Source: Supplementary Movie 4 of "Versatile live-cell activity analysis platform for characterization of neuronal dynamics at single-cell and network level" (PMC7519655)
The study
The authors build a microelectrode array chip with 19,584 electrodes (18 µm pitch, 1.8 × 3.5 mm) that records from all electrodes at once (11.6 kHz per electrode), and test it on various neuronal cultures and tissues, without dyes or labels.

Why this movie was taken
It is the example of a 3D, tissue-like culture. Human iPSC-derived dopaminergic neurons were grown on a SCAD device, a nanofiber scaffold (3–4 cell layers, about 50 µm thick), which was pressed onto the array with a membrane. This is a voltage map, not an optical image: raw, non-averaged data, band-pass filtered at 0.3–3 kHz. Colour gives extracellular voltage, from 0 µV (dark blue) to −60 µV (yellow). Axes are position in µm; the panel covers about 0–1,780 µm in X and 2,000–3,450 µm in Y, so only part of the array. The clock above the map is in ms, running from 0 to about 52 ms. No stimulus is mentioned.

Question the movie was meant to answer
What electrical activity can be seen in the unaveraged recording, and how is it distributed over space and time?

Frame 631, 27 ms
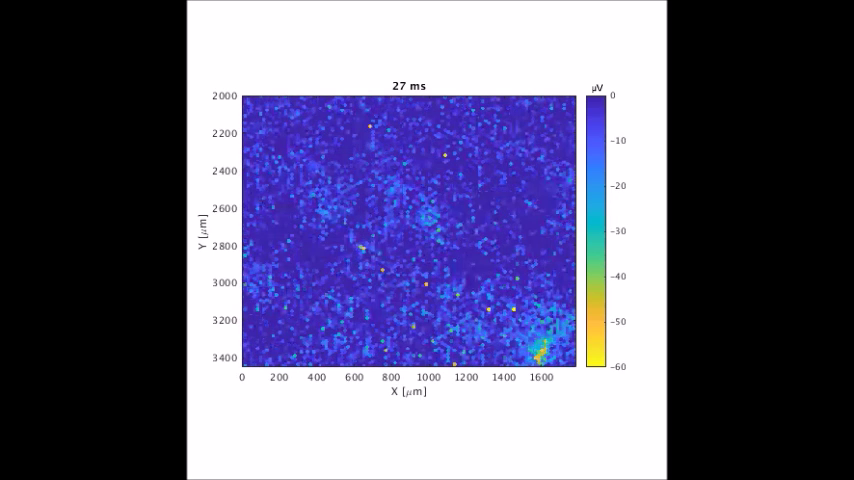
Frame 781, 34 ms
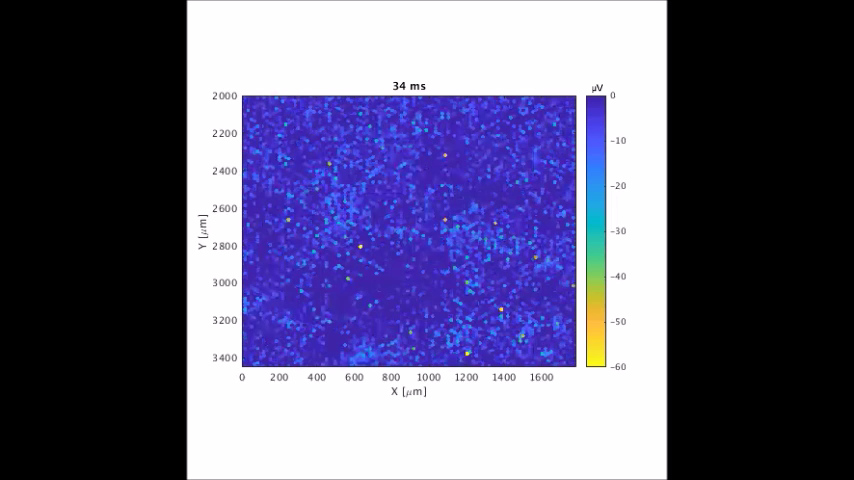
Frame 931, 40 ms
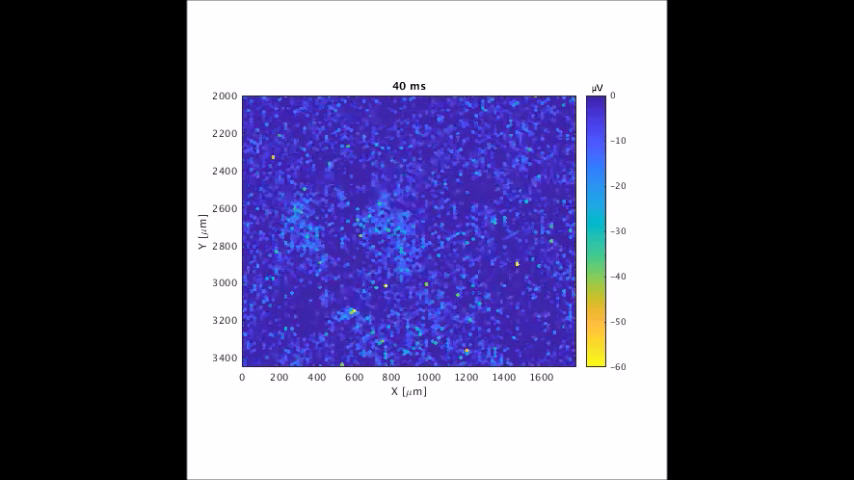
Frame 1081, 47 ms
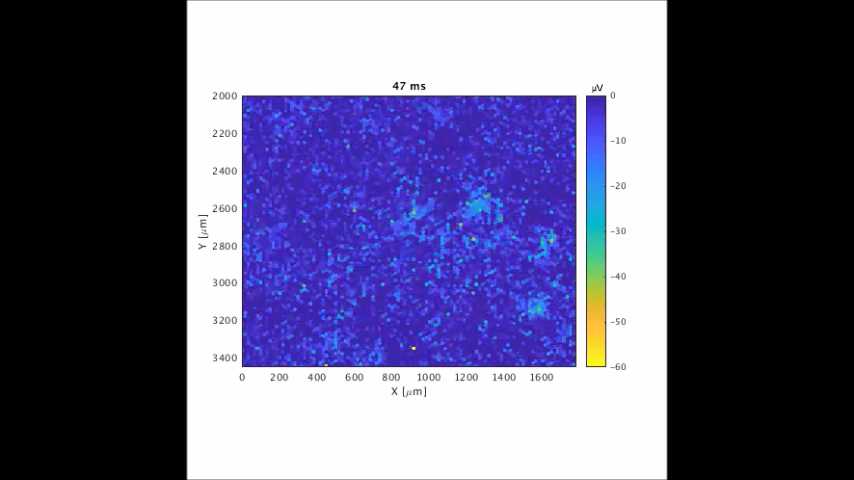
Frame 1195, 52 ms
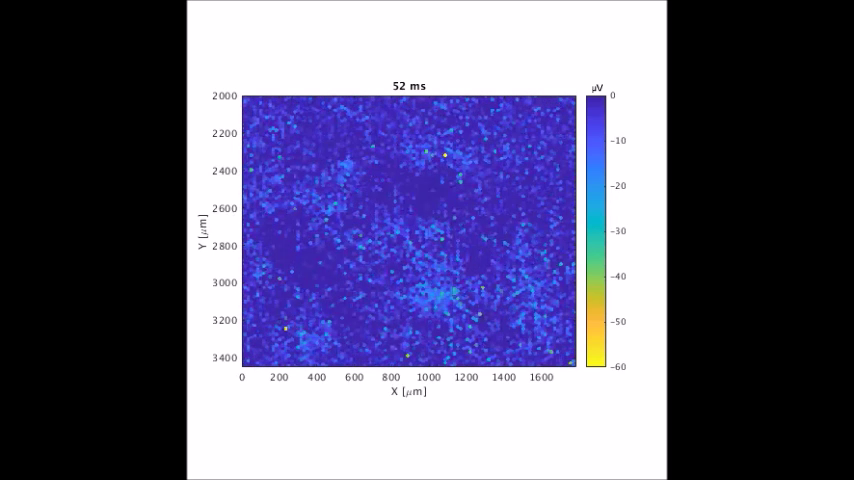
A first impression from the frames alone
Forward volley followed within about half a millisecond by a return volley on the same route. Seen: a volley runs from near the outer edge (43 ms) to a −40 to −60 µV core closer to the lower border (44 ms). According to the notes it ends at 44.3 ms, and a patch starts back at 44.7 ms, reaching a near-limit core by the edge at 46 ms. The notes prefer a neighbouring axon. Established: reflection of action potentials can occur where axon geometry or excitability changes, but refractoriness normally prevents it near the turning point. Inference: other possibilities are reflection, fast local recruitment of an opposed axon (synaptic, gap-junctional or ephaptic), or chance. The tight timing and shared route make it worth testing.

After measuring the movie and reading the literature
A nerve pulse appears to double back
Once in a 52 ms recording of human neurons on aligned fibres, a travelling nerve pulse fades and within a few tenths of a millisecond another runs back beside its path; a bending or branching axon would explain this, but one event cannot rule out an unrelated neighbouring axon.

What cannot be tested comes first. A linked return should follow every spike of the same unit at a fixed delay. This strong unit appears once in 52 ms. Of three passages found along its exact path, only this one has a return within 0.5 ms, though the other two are weaker and may be other cells.

The event itself is real. A compact negative patch runs from (1667,2721) µm at 42.9 ms to (1285,3107) at 44.8-44.9 ms, at 0.32 m/s, on many electrodes. It ends about half a millisecond later than the first reader's notes say. As it fades, weak signal appears on both sides and splits into two patches heading east. One fades; the other strengthens and runs up beside the first route at 0.39 m/s until 46.5 ms, making a V on a distance-time plot.

"Same route" needs narrowing. The paths share about 200 µm, offset there by 23 µm, about one electrode pitch, and are 100 µm or more apart at the return's start and end. The return passes the nearest forward points after only 0.9-1.3 ms near the turn. With normal refractoriness this makes same-membrane reflection unlikely, though not impossible.

The 143 µm gap is crossed at 0.34-0.43 m/s if timed from the last strong frames, close to the movie's 0.38 m/s, but at 0.57-0.82 m/s from the fading frames. Ordinary conduction round a bend or branch is therefore enough, without being demonstrated. Aligned fibres, bent tracks and an apex in Fig. 3g make it plausible.

Chance remains serious. There are 44 long tracks. Strictly opposed end/start pairs number 1, expected in 23% of time shifts; the looser count of 3 against 0.45 includes two near-right-angle pairs. The bridge is unique in time at the sites I picked, but ranks only third of 44 track ends with fixed geometry. On this route alone, three return-path detections in 52 ms put a match at roughly 9% over three passages, before allowing for my choice of route.

I put a bending or branching axon at 50% and chance at 34%. Fast recruitment of a neighbour is possible but nothing requires it. The paper describes propagation along arbors, not reversal, in what I read. Single spikes in turning, branching axons are known, so what is new is one unproven example in this preparation. A longer recording with blockers would decide: a hairpin predicts a fixed, blocker-resistant return, chance predicts none.

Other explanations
Chance, an unrelated axon in the same tract (about 34%). For: dense traffic (44 long tracks in 52 ms, 36 net downward, 8 upward), strict-opposition P = 0.23, 2 of 3 forward passages without a close return, route chosen after seeing it; the opposed pair at 15.5-17.3 ms looks like crossing units. Against: only 3 detections on the return path in 52 ms, so a start in a given 0.5 ms window is expected about 3% of the time, roughly 9% over three passages (inference from a check, before allowing for route choice); bridging signal.
Fast recruitment by gap junction or local field (about 8%). For: the 0.2-0.4 ms gap allows it, and the 0.57-0.82 m/s late-frame speed would fit a jump; terminating spikes give a coupling field in PMC11970907. Against: conduction measured from the strong frames suffices; no blocker test.
Chemical synapse (about 3%). Against: too short for synaptic delay plus spike initiation (established knowledge).
Reflection on the same membrane (about 4%). Against: return begins 100 µm off the path, and re-enters in about 1 ms, when refractoriness is expected (established knowledge). The 23 µm offset on the shared stretch does not alone exclude it.
Display or tracking artefact (about 1%). Against: both troughs in raw multi-electrode traces.

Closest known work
Nearest: PMC5633342 (opened at passages): individual action potentials followed along branching rat cortical axons on a dense array, distances 'with all its turns', no branch-point failures in more than 8,000,000. Same: single spikes in turning, branching axons. Differs: template matching, 2D. Left as new: one unaveraged example, in human neurons on a scaffold, of an apparent return along a tract, unproven as one cell.
PMC7519655 (source, opened at passages): arbor propagation in this movie, not the return.
PMC9768978 (opened at passages): neurons align along SCAD fibres; DRG axon velocity from averages, network velocity 0.14 m/s; no single-spike turn in passages seen.
PMC6742744 (opened at passages): arbors mapped by averaging; no return in passages seen.
PMC11970907 (opened at passages): field of annihilating spikes, earthworm plus model; bears on the local-field rival only.
PMC9287264, PMC7895385 (abstract openings only): models of ephaptic effects in fibre bundles.
Searches for spike reflection found no close match.

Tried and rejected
Repeat of the forward unit: other passages score 7.0 and 5.6 against 22.6, so not identified as the same unit; fixed delay untestable.
Straight-line route filter: its 'reverse' detection at 43.9 ms coincides with the forward volley and is probably leakage, so I used exact-path templates instead.
Percentile of bridge signal: compared a maximum over several frames with single frames and was too favourable; replaced by a windowed test and a test at all 44 track ends.
Electrode pattern match: rank correlation 0.41 over 135 electrodes, expected from shared location; not used.
Movie 5 two-peak sites (194 of 1,924, median gap about 1 ms): fits gave no clear opposed pair, ringing possible; came out against a simple positive control.
Movies 1 and 3 were not tracked: other tissue and time scale.

